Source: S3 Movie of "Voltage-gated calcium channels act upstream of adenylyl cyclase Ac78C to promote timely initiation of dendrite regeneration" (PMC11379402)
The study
The authors use a pulsed UV laser to sever axons or dendrites of sensory neurons in living, unanaesthetised Drosophila larvae, and test whether calcium and cAMP take part in the response to dendrite injury and in dendrite regrowth.

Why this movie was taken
It is one example from a set in which calcium channel subunits were knocked down by RNAi only in the neurons imaged. Here the target is Ca-α1D, the L-type voltage-gated calcium channel subunit (RNAi line A). One class IV (ddaC) nociceptive neuron in a mid third-instar larva expresses the calcium sensor GCaMP6f (grey, brighter when calcium rises). The view is centred on the cell body; the dendrite on the right side was severed. Single panel, single-plane widefield, about 3 frames per second; printed clock 0 to 66 s. Scale bar 10 µm. A filter is switched and the laser fired shortly after recording starts (switching is 1-2 s in), so early brightness changes may be optical; the exact cut frame is not given.

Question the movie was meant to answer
With Ca-α1D knocked down, what does the calcium signal in the cell body do after a dendrite is cut?

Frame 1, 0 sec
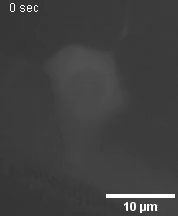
This class IV (ddaC) nociceptor is at rest, with low calcium in its cell body. GCaMP6f glows only faintly above background throughout the soma, which is about 11 µm across. The slightly dimmer centre is probably the nucleus, from which this sensor is largely excluded. Tapering corners mark where neurites leave the soma, and the broad extension below it may be the axon or a large dendrite. Most of the arbor is too dim or out of focus to follow, and no injury response is visible yet.

In life, ddaC dendrites spread beneath the larval epidermis and detect harmful heat and mechanical force, while the axon carries spikes to the central nervous system. Pumps and exchangers hold cytosolic calcium near 100 nM, against millimolar levels outside. Cutting a dendrite should let calcium and sodium in through the torn membrane and depolarise the cell. Depolarisation spreads to the soma far faster than calcium can diffuse there, and could open voltage-gated channels in its membrane.

Ca-α1D forms the pore of the L-type channel, so its knockdown tests whether that route supplies the somatic rise. If it is the main route, the response should be weak or absent; a strong rise would point to other channels, internal stores or residual Ca-α1D, since RNAi is rarely complete.

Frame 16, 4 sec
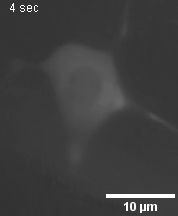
Calcium is now rising from the injured side of the neuron inward. The right-hand dendrite, invisible at rest, shows GCaMP6f signal by about 1 s. The soma corner where it joins brightens at about 2 s, and by 4 s reaches roughly three times its resting signal above background. Being so thin, the dendrite should look dim in widefield, so its brightness suggests high calcium inside. The cut itself is not visible, but calcium probably enters at the torn end and through dendritic channels.

The far side of the soma lags by a second or two and is up by about half at 4 s, still climbing. This spread fits buffered calcium diffusing in from the dendrite, or local entry beside it. The one-sided start does not by itself point to missing L-type channels: in the study's dendrite-cut example with no knockdown named (S1), calcium also enters from the injured corner, with the far side about a second behind. The difference to look for is how large the soma-wide rise becomes.

A drop in background haze at 1-2 s and newly visible neurites suggest that focus or the filter switch adds to the general brightening, but neither easily explains the one-sided gradient. The central dark disc, now clear, supports its being the nucleus.

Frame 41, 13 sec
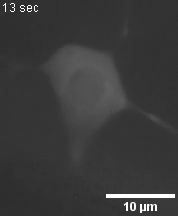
The calcium rise becomes soma-wide but stays modest, and by 13 s it has just begun to fall. The peak where the injured dendrite joins the soma tops out at about 6 s at some three and a half times its resting signal, then loses its excess over the next several seconds. Meanwhile the far cytoplasm keeps climbing to about 8-10 s, when GCaMP6f over the whole soma reaches about twice its resting level above background. By 13 s it is nearly even, with only a slight excess left on the injured side. GCaMP6f loses calcium at 1-5 per second (PMC5138832), so these slower changes should track calcium itself.

A corner that falls while the rest rises fits buffered calcium spreading across a 10 µm soma over several seconds, with pumps in the plasma membrane and ER then removing it. Supply to the soma must also be dropping, although the dendrite still glows.

The soma therefore does respond, but weakly. In the study's dendrite-cut example with no knockdown named (S1), the soma rises about twelvefold within some 5 s of onset. A twofold rise here fits loss of Ca-α1D current, which normal class IV neurons do use: heat-evoked dendritic calcium transients hardly occur in Ca-α1D mutants (PMC4786431). Still, this is one cell against one, and background haze may shrink the measured rise here.

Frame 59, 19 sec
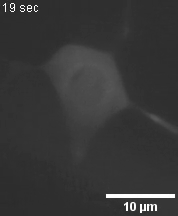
The injured dendrite brightens a second time while the soma settles back toward rest. From about 16 to 19 s GCaMP6f in the dendrite climbs until its total signal is about 1.4 to 1.9 times that at 13 s, and it becomes the brightest part of the neuron. Its width and the sharpness of the soma's edge hardly change and the other neurites do not brighten, so a whole-cell focus shift is unlikely, though this dendrite alone could have tilted into focus. If real, the brightening means renewed calcium entry or release there, perhaps through an unsealed end, dendritic channels or internal stores. That argues against resealing by now.

The soma does not follow. The slight excess at the dendrite's junction is gone by about 16 s, and GCaMP6f then dims evenly, having lost about a third of its rise above rest by 19 s. Pumps in the plasma membrane and ER would produce such a decline, with bleaching adding a little. The soma's far larger volume could dilute and remove whatever arrives.

A second dendritic load that leaves the soma quiet again shows weak amplification there. This remains consistent with loss of Ca-α1D, without proving it.

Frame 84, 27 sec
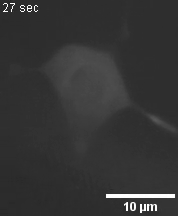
The soma keeps settling slowly, with no new calcium rise. GCaMP6f dims evenly through the cytoplasm between 19 and 27 s, by about 15% of its signal above background, and the junction with the injured dendrite shows no renewed excess. The nucleus stands out a little less, as expected if cytoplasmic signal is falling toward the nuclear level, though a small focus drift would do the same. Tissue around the cell dims only about 4% in the same time, so pumping is a likelier main cause than bleaching, although the sensor need not bleach at the same rate as its surroundings.

The injured dendrite remains the brightest part of the neuron, peaking again near 24 s. Its persistence still suggests high calcium, but steady brightness need not mean steady calcium: GCaMP6f approaches saturation around a micromolar, so a falling level could be hidden. Continued entry through the torn end, proposed earlier, is therefore possible but not required.

About 25 s after injury, the soma still shows no delayed surge, which remains compatible with reduced L-type entry.

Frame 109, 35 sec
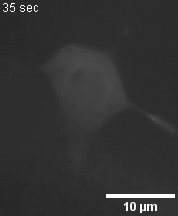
The injured dendrite is now probably beginning to lose its calcium load. Its GCaMP6f signal, still strong at 28 s, weakens from about 30 s and is modestly lower by 35 s, while the soma dims much less. Uniform bleaching should reduce both by a similar fraction, so falling calcium in the dendrite is plausible. However, the neurite on the opposite side also fades, so a focus shift may contribute.

If the fall is real, removal now exceeds entry. Gradual sealing of the torn end, pump recovery, or both could do this, making the resealing idea set aside at 19 s plausible again. Calcium may also have been falling earlier, with the change appearing only as GCaMP6f left saturation.

The soma signal stays even through the cytoplasm, with no renewed excess at the dendrite junction. More than 30 s into the recording there is still no delayed surge, as expected if L-type entry is reduced.

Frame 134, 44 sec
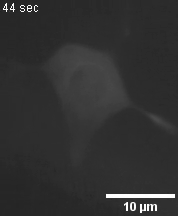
The neuron changes little over these 9 s, and the soma stays near its new low level. GCaMP6f remains even through the cytoplasm, dimming slightly at most, with no renewed excess where the injured dendrite joins. Slow pumping toward rest or bleaching would both fit.

The dendrite's calcium loss, suggested at 35 s, does not clearly continue: its signal wavers and looks somewhat softer at 44 s, but without a steady fall. The opposite neurite becomes visible again from about 41 s, so focus is drifting, and focus probably explains more of the earlier fade than I allowed. The case for resealing is correspondingly weaker.

The dendrite still shines most strongly a few micrometres from the soma, with a dimmer stretch between. If calcium remains high there, a narrow neck and the soma's large volume could keep its effect on the soma small. About 40 s after injury, no delayed somatic surge has appeared, still consistent with reduced L-type entry.

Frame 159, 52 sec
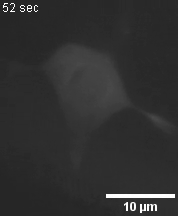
The injured dendrite changes shape while the soma stays close to its settled state. Its far part broadens from about 1.0 to 1.3-1.6 µm at half height and fans out beyond a still-narrow neck beside the soma. The dendrite's peak brightness slips, but its total signal summed across the width is as high at 52 s as at 44 s, so its load is spread out rather than lost. Early swelling, from ion and water entry through damaged membrane, would spread the same sensor over a wider process. A tilt of the far part out of focus would look similar, although the neck stays sharp.

GCaMP6f in the soma remains low and nearly even through the cytoplasm, and the junction gains no clear excess. The nucleus stands out slightly less than at 44 s and the soma's edge is slightly softer, so focus probably explains this better than a further calcium fall.

About 50 s after injury, whatever calcium the dendrite retains is still not provoking a soma-wide response. That remains compatible with reduced L-type entry, but after this long the injury depolarisation may itself have faded, so continued quiet adds little new evidence about Ca-α1D.

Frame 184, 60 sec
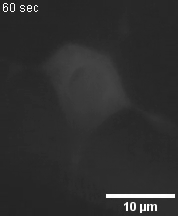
The injured dendrite is now probably losing its calcium load, and more clearly than at any earlier point. Its total GCaMP6f signal holds to about 54 s, then more than halves by 60 s, leaving it dimmer than the soma, which changes by only a few percent. Bleaching should not single out the dendrite, and the nucleus stays outlined, the soma's edge keeps its sharpness and the opposite neurite stays faintly visible, so focus loss across the whole cell is unlikely. A tilt or local drift remains possible, because the dendrite also broadens further as it fades.

If the fall is real, pumps are now outpacing entry, perhaps because the torn end has sealed, although sensor leaking from an open end would also darken the dendrite. The broadening seen at 52 s persists, so swelling stays possible, followed by sensor loss or by calcium clearance; blur fits too.

The junction shows no excess as the dendrite fades, so no large pulse of calcium reaches the soma. The somatic response remains the single early rise, strongest beside the dendrite and about twofold overall, consistent with Ca-α1D knockdown.

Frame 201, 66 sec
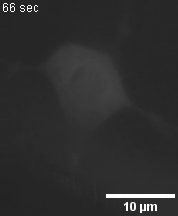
The injured dendrite has probably given up most of its excess calcium, and the neuron ends the movie close to a quiet state. The dendrite's GCaMP6f signal slips a little further to about 63 s, then stays low, at roughly a third of its level at 52 s and dimmer than the soma. The opposite neurite and the soma's edge hold steady, so a general loss of focus is unlikely, although local drift could still contribute. The dendrite was invisible at rest, so its remaining glow may be residual calcium, but better focus could also reveal it. Pumping with reduced entry would explain the low level; neither sealing of the end nor loss of sensor through it can be seen.

The soma barely changes, still perhaps a fifth above its resting signal, and its junction with the dendrite shows no new rise. Over 66 s, this knockdown neuron therefore shows one early somatic rise that starts on the injured side, about doubles the soma's signal by 8-10 s and then decays, with no delayed surge. The study's dendrite-cut example with no knockdown named (S1) rises about twelvefold and is still near fivefold at 59 s. That contrast fits L-type channels normally amplifying the injury signal, but only a set of neurons, measured alike, can show it.

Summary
This class IV nociceptor meets dendrite injury as a local calcium load that spreads weakly through its soma and is cleared. At 0 s GCaMP6f is faint throughout the soma. By about 1 s the injured dendrite lights up, and from 2 s calcium rises at the soma corner where it joins, probably from entry through the torn end and dendritic channels. That corner peaks at about 6 s, at some 3.5 times its resting signal. The far side follows more slowly, and the whole soma about doubles by 8-10 s. The local excess is nearly even by 13 s and gone by 16 s, as buffered diffusion and pumping would produce. The soma then dims to a plateau from about 35 s, perhaps a quarter above rest.

The dendrite brightens again at 16-19 s and is then the brightest part of the neuron. Its total signal wavers but holds to about 54 s while its far part broadens, then more than halves by 60 s, ending dimmer than the soma. Removal probably came to exceed entry; resealing could explain that but is not visible. No delayed surge appears in the soma.

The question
Largely answered for this cell. With Ca-α1D knocked down, calcium in the soma still rises after a dendrite is cut, but only about twofold, starting beside the injured dendrite and peaking soma-wide at 8-10 s. It decays by about half in the next 16 s, with no later surge even when the dendrite brightens again. In the study's dendrite-cut example with no knockdown named (S1), the soma also lights first on the injured side, but rises about twelvefold within some 5 s and is still near fivefold at 59 s. The contrast fits L-type channels normally amplifying the injury signal in the soma. Other work supports the channel's role in these cells: heat-evoked dendritic calcium transients hardly occur in Ca-α1D mutants (PMC4786431).

The ratio is uncertain, because the filter switch and focus change affect the 0 s baseline, background haze is higher here, and the two movies may be scaled differently. One neuron against one cannot show that knockdown is the cause.

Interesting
1. The dendrite brightens again at 16-19 s, by about 1.4 to 1.9 times, while the soma keeps falling. Renewed entry or store release could do this, with a narrow neck and the soma's large volume isolating it; this dendrite could also have tilted into focus. Moderately sure it is real, since its width and the soma's sharpness do not change. A lasting bright stump also appears in S1, so persistence is not special to the knockdown. Test: fast volumetric imaging with a calcium-insensitive reference protein.

2. The dendrite dims mostly between about 55 and 60 s. The torn end may seal, GCaMP6f may leave saturation, or sensor may leak out. Fairly sure of the dimming, unsure of the mechanism. Test: a membrane-impermeant dye applied at different times to a fillet preparation, alongside a lower-affinity sensor and a cytosolic reference.

3. The dendrite's far part widens from about 0.9 µm at 27 s to 1.3-1.6 µm at 52 s and stays broad, while its neck stays narrow and total signal is at first kept. Early swelling fits, but a tilt out of focus would look similar. Sure of the widening, unsure of the cause. Test: confocal stacks of a membrane marker after injury, in control and knockdown neurons.

